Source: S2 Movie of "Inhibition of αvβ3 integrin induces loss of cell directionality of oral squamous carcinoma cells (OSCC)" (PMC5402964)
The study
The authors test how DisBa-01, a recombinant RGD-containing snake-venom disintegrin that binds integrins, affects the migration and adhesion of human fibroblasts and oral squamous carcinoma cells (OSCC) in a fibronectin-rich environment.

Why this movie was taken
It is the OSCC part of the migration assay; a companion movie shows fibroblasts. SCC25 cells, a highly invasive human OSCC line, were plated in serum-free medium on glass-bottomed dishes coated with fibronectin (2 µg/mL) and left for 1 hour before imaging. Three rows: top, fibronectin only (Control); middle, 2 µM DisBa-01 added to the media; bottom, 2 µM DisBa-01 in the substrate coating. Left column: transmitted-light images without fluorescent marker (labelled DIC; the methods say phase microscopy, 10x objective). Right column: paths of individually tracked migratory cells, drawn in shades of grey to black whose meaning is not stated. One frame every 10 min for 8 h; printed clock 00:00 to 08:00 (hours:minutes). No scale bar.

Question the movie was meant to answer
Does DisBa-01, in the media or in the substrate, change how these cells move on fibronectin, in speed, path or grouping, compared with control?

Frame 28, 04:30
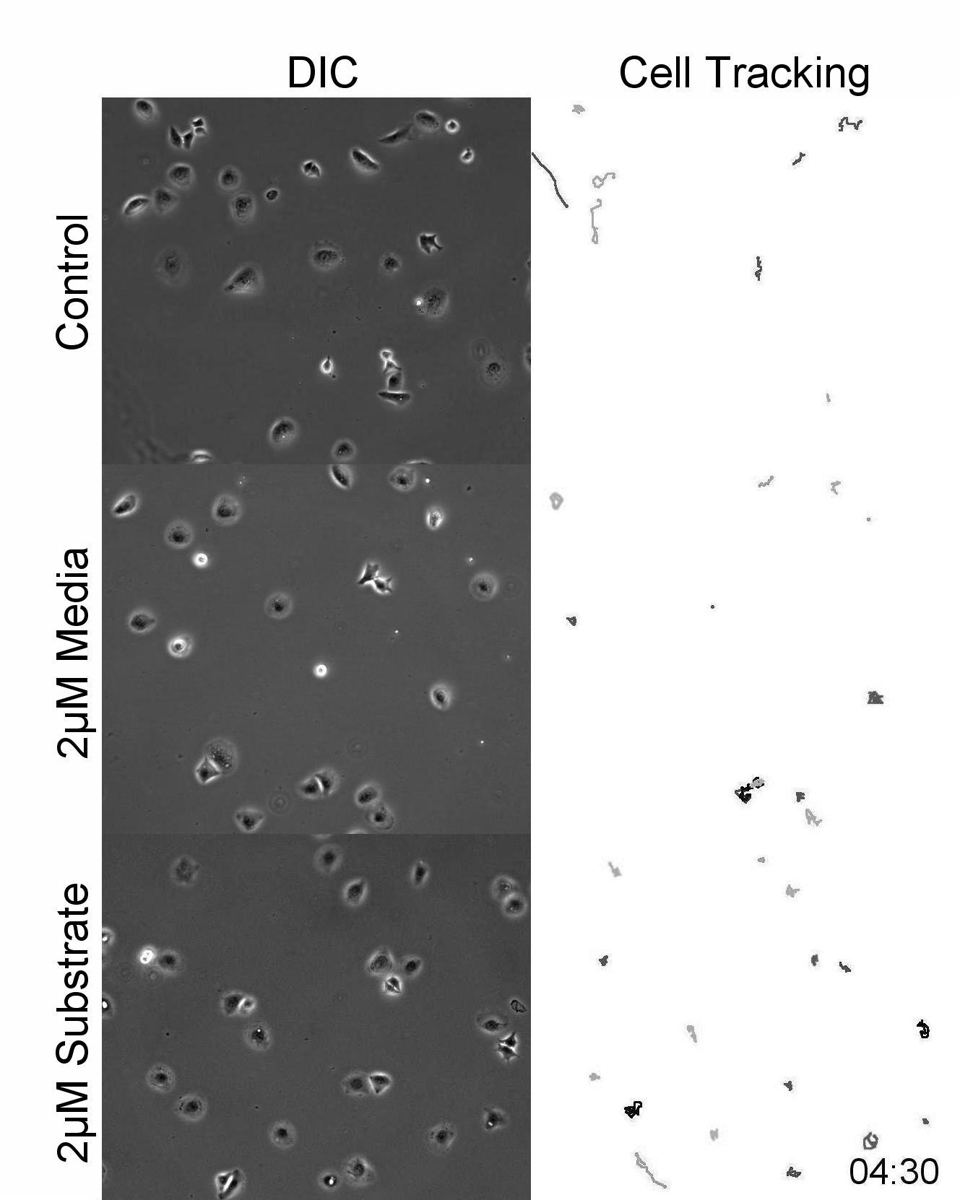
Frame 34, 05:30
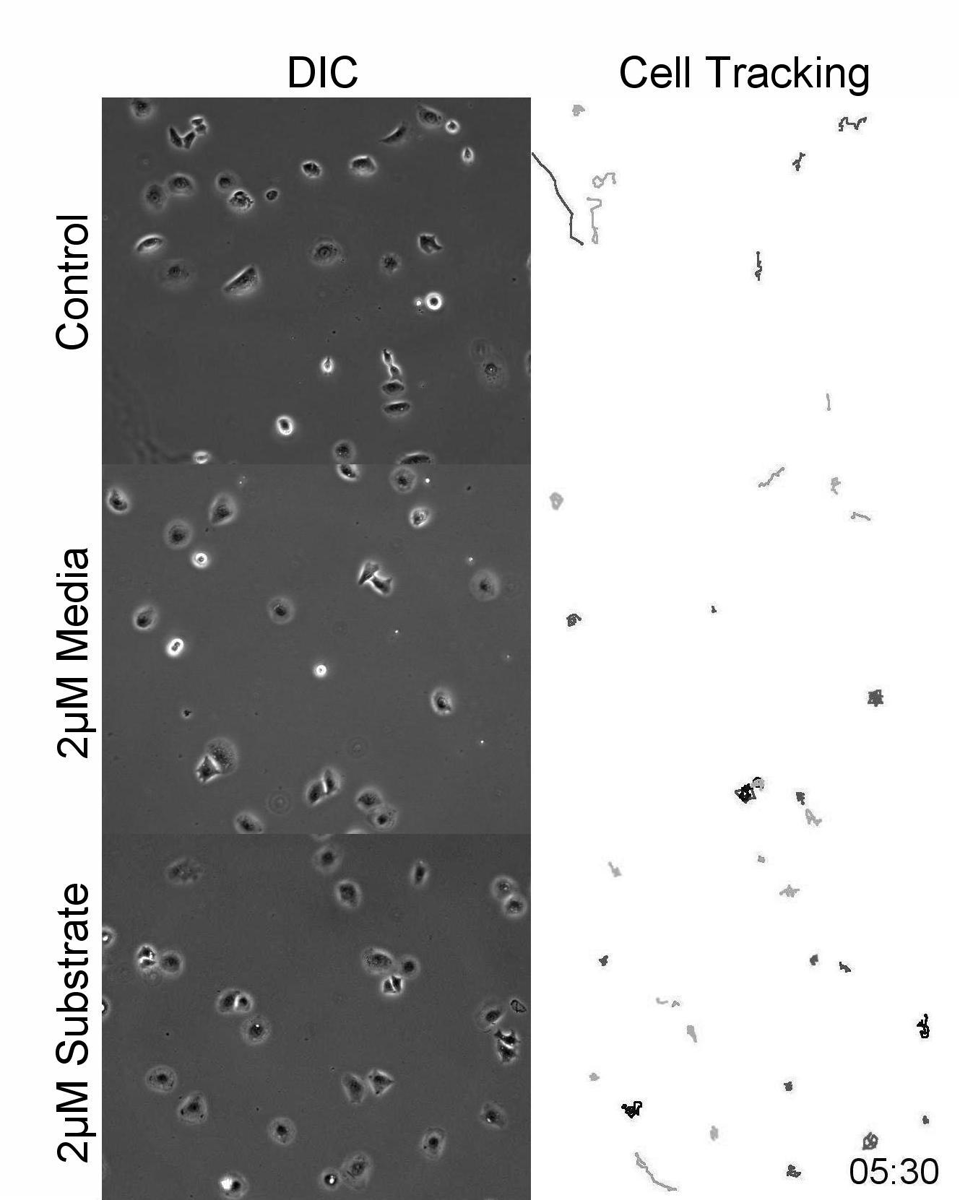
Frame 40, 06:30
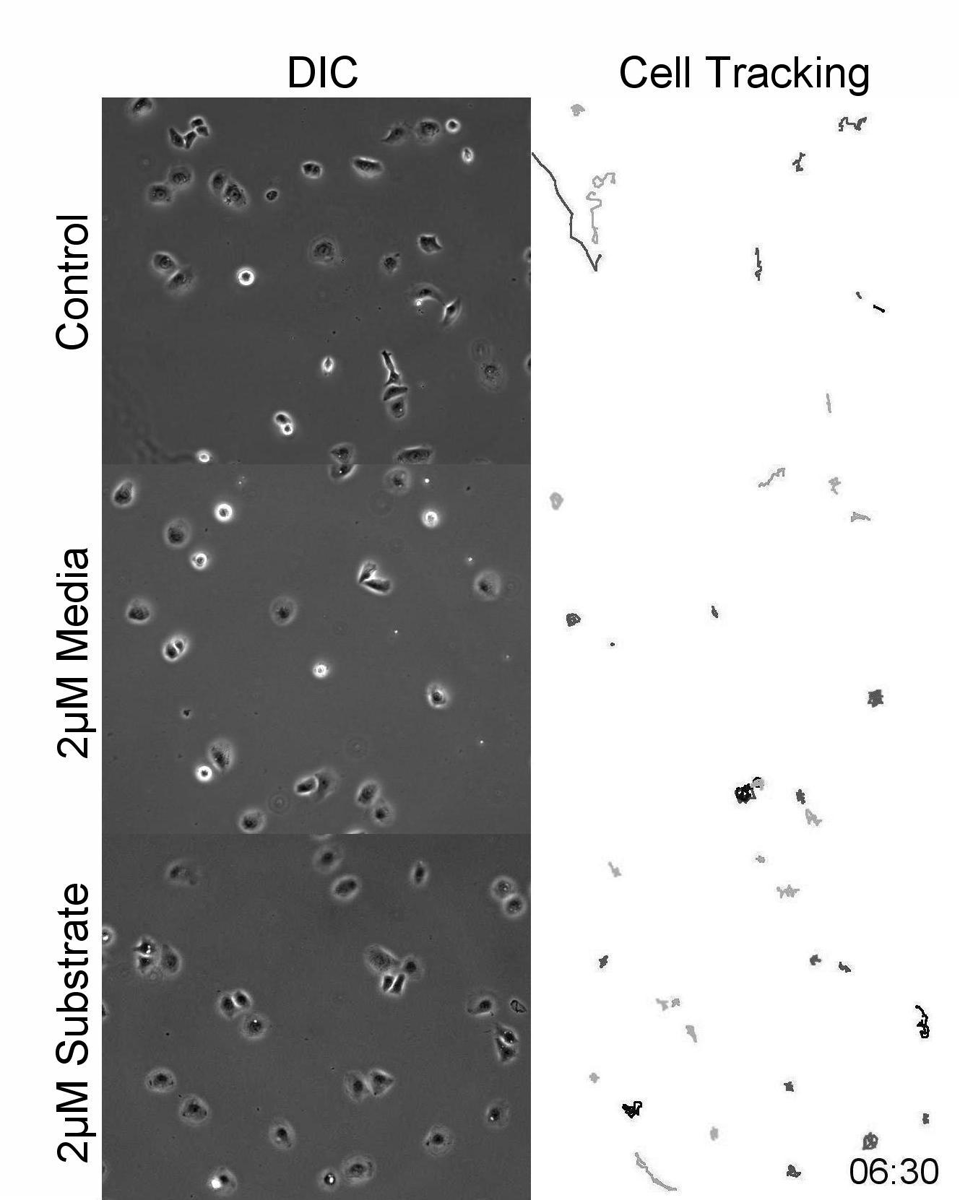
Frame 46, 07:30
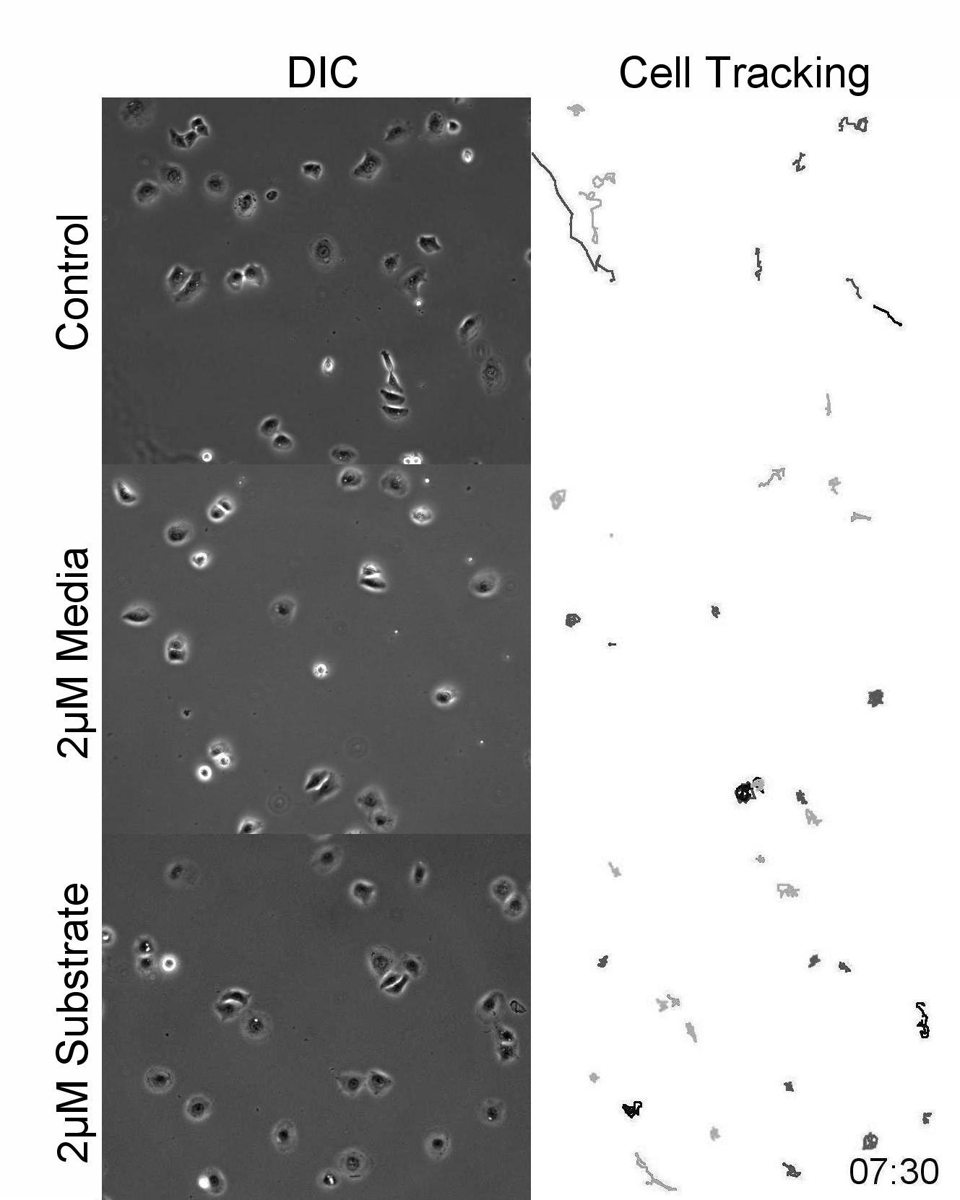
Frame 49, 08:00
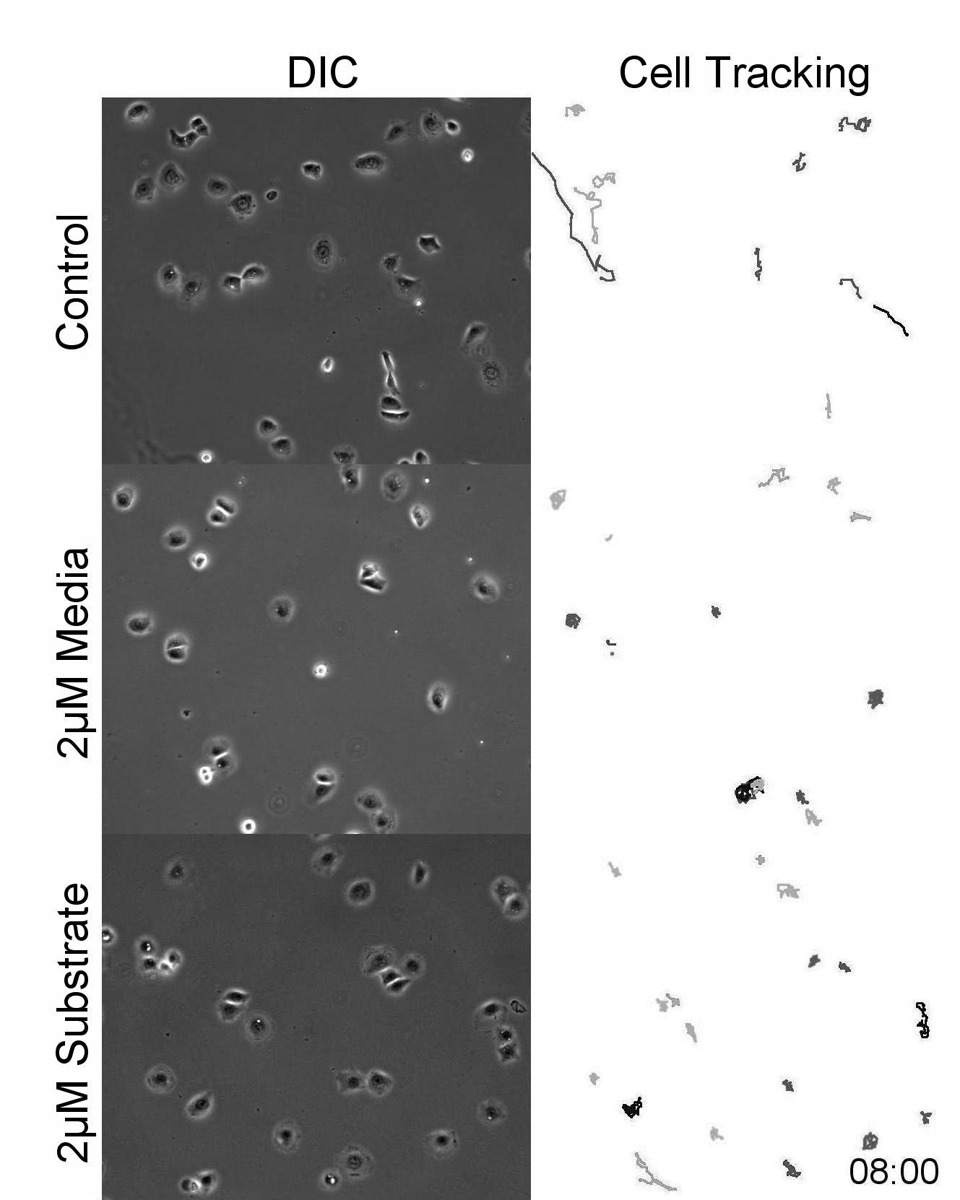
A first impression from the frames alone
One control cell blebs and recovers repeatedly without dividing or dying. Seen: a cell that had been spread for hours contracts by 05:20 and is covered in blebs or dark granules at 05:30. It smooths by about 05:50-06:10, is strongly blebbed at 06:20, is calmer at 06:30, blebs again at 07:00, is smooth at 07:10, is contracted and granular at 07:30, and is spread again by 07:40-08:00. The intervals are roughly 50, 40 and 30 minutes, but 10-minute sampling makes the rhythm uncertain. My notes record only the first episode. Established: blebbing follows high cortical contractility or weak membrane-cortex attachment, and oscillating RhoA-myosin contraction is known in other cells. Inference: this may be a slow contractile oscillation or repeated sublethal stress. It happens without DisBa-01, so contraction with blebbing elsewhere in this assay cannot be credited to the disintegrin.

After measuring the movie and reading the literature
One untreated cancer cell blebs repeatedly and survives
In the drug-free control, one oral cancer cell out of about 33 in view, after lying flat for five hours, contracted and grew surface blisters in three clear bouts within about 100 minutes, partly recovering between them, and was still attached when the film ended, having neither divided nor visibly died.

What cannot be tested comes first. There is no death or contractility reporter, no inhibitor, and one frame per 10 minutes, so cause and rhythm stay open. The claim covers one cell of about 33 in view in the control row, with three clear bouts and one weak one.

This SCC25 cell lies flat for five hours. It contracts at 05:20 and is ragged with blebs at 05:30. It re-spreads, is ringed by round dark blebs at 06:20, settles, blebs most strongly at 07:00, settles, and is small and granular at 07:30. At 08:00 it is attached and flat. Texture energy is 73-132 in frames 2-32, then 506, 508 and 548 at frames 34, 39 and 43, with 274 at frame 46. Two reference cells do not change with it, and nothing passes over it.

Several results weaken the first description. Texture between bouts stays at 140-244, dark dots persist to the end, and a plain dot count separates the bouts poorly. Whole-field sharpness also rises late, peaking at frame 43, although reference cells stay steady. Contraction is not obvious at the second bout. Spacings of 50, 40 and 30 min are too few and too coarsely sampled to be a rhythm.

The first bout coincides with the cell meeting its upper-left neighbour. Blebbing outlasts contact, so contact is only a possible trigger.

The best explanation is non-lethal contractile blebbing in bouts. A useful contrast exists in S4: one beta3-overexpressing cell in the substrate row rounds at 06:30 and stays round, blebbing and shrinking to 08:00 without re-spreading, which is what a one-way, death-like process looks like in this assay. The control cell instead re-spreads each time. Early or abortive apoptosis is still the main rival, because recovery is incomplete and the film stops an hour after the strongest bout; recovery from apoptotic blebbing is known. Mitosis is unlikely.

No other cell with repeated bouts was found in S2, S1 or S4, but the views were mostly sampled and both scans missed two of the three known bouts. Absence under DisBa-01 is therefore not established, and no comparison between conditions can be made.

The paper plots speed, tracks, adhesions and protrusions and, in what I read and viewed, does not mention blebbing. Spontaneous myosin-dependent blebbing of untreated carcinoma cells is published, as is non-apoptotic blebbing in adherent precursors. What is left is a single-cell example in SCC25 with partial recovery between bouts. Imaging at 10-30 s with a caspase reporter and a ROCK inhibitor, scoring contacts, would decide the cause.

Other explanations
1. Early or abortive apoptosis, death after the film (about 18%). For: incomplete recovery, persistent dots, serum-free medium, late onset; film ends 1 h after the strongest bout. Against: re-spreads after each bout, unlike the death-like S4 cell (n = 1, other construct and condition, itself without a death marker). Recovery after apoptotic blebbing is known, after removing an applied stimulus (PMC6170572).
2. Contact-triggered contraction as main cause (about 12%). For: first bout coincides with meeting the neighbour (frames 32-34). Against: bouts at or after separation (43, 46); other touching pairs seen in the movie show no such bouts on sampled frames, though pairs were not counted. The S4 cell also lies beside a neighbour while blebbing, which does not distinguish cause.
3. Delayed or failed mitotic rounding (about 5%). Against: never becomes the bright sphere of the nearby dividing cell, frames 37-42.
4. Debris, second cell, focus or compression (under 3%). Against: steady reference cells, continuous body.
The remainder is unknown. A 30-50 min oscillator is a sub-case of the best reading, not testable here.

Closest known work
Nearest opened: PMC9016622: a subpopulation of untreated MDA-MB-231 carcinoma cells blebs spontaneously; thrombin raises this about 3-fold, myosin II inhibition suppresses it, and 5 h thrombin did not increase death. Same: blebbing without treatment in a carcinoma line. Differs: cell line; passages read do not describe separated bouts over hours in a spread cell; gentle compression reduced blebbing. Left as new: one SCC25 cell with 3 bouts and partial re-spreading.
PMC4773234 (opened): spontaneous non-apoptotic blebs, about a minute each, in adherent mesenchymal precursors. Differs: cell type, no whole-cell bouts in passages read.
PMC6170572 (opened): review of recovery after apoptotic blebbing. Differs: applied stimulus and wash-out.
Abstract only: PMC11378911, excitable Rho in retractions; PMC5216406, A431 survival time-lapse.
Eight searches returned no title or abstract reporting repeated blebbing bouts in SCC25.

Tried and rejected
Automatic tracking slid onto the neighbour, so centres were hand-placed. Area segmentation failed.
My first scans and close views of the control row omitted its top strip (row starts at y 98, not 166); re-examined on 24 frames plus a scan of all frames: no cell with similar bouts; the top hit (frame 26) is a granular elongated cell.
Search for one-frame texture spikes in S2 and S4, all rows: of the three known bouts only frame 43 is among the top 10 control hits; frames 34 and 39 are not. The earlier dark-dot scan likewise found frame 43 best. Both scans have low sensitivity and many false hits (dividing pairs, cell edges), so bouts elsewhere could be missed, and most close views sampled every 2nd to 4th frame.
The spike scan did lead to the S4 cell that blebs without recovery.
A media-row cell near x 430, y 510 repeatedly rounds and partly re-spreads but without dark surface blebs: not counted as a repeat.
Focus, repeated-frame and debris explanations rejected.

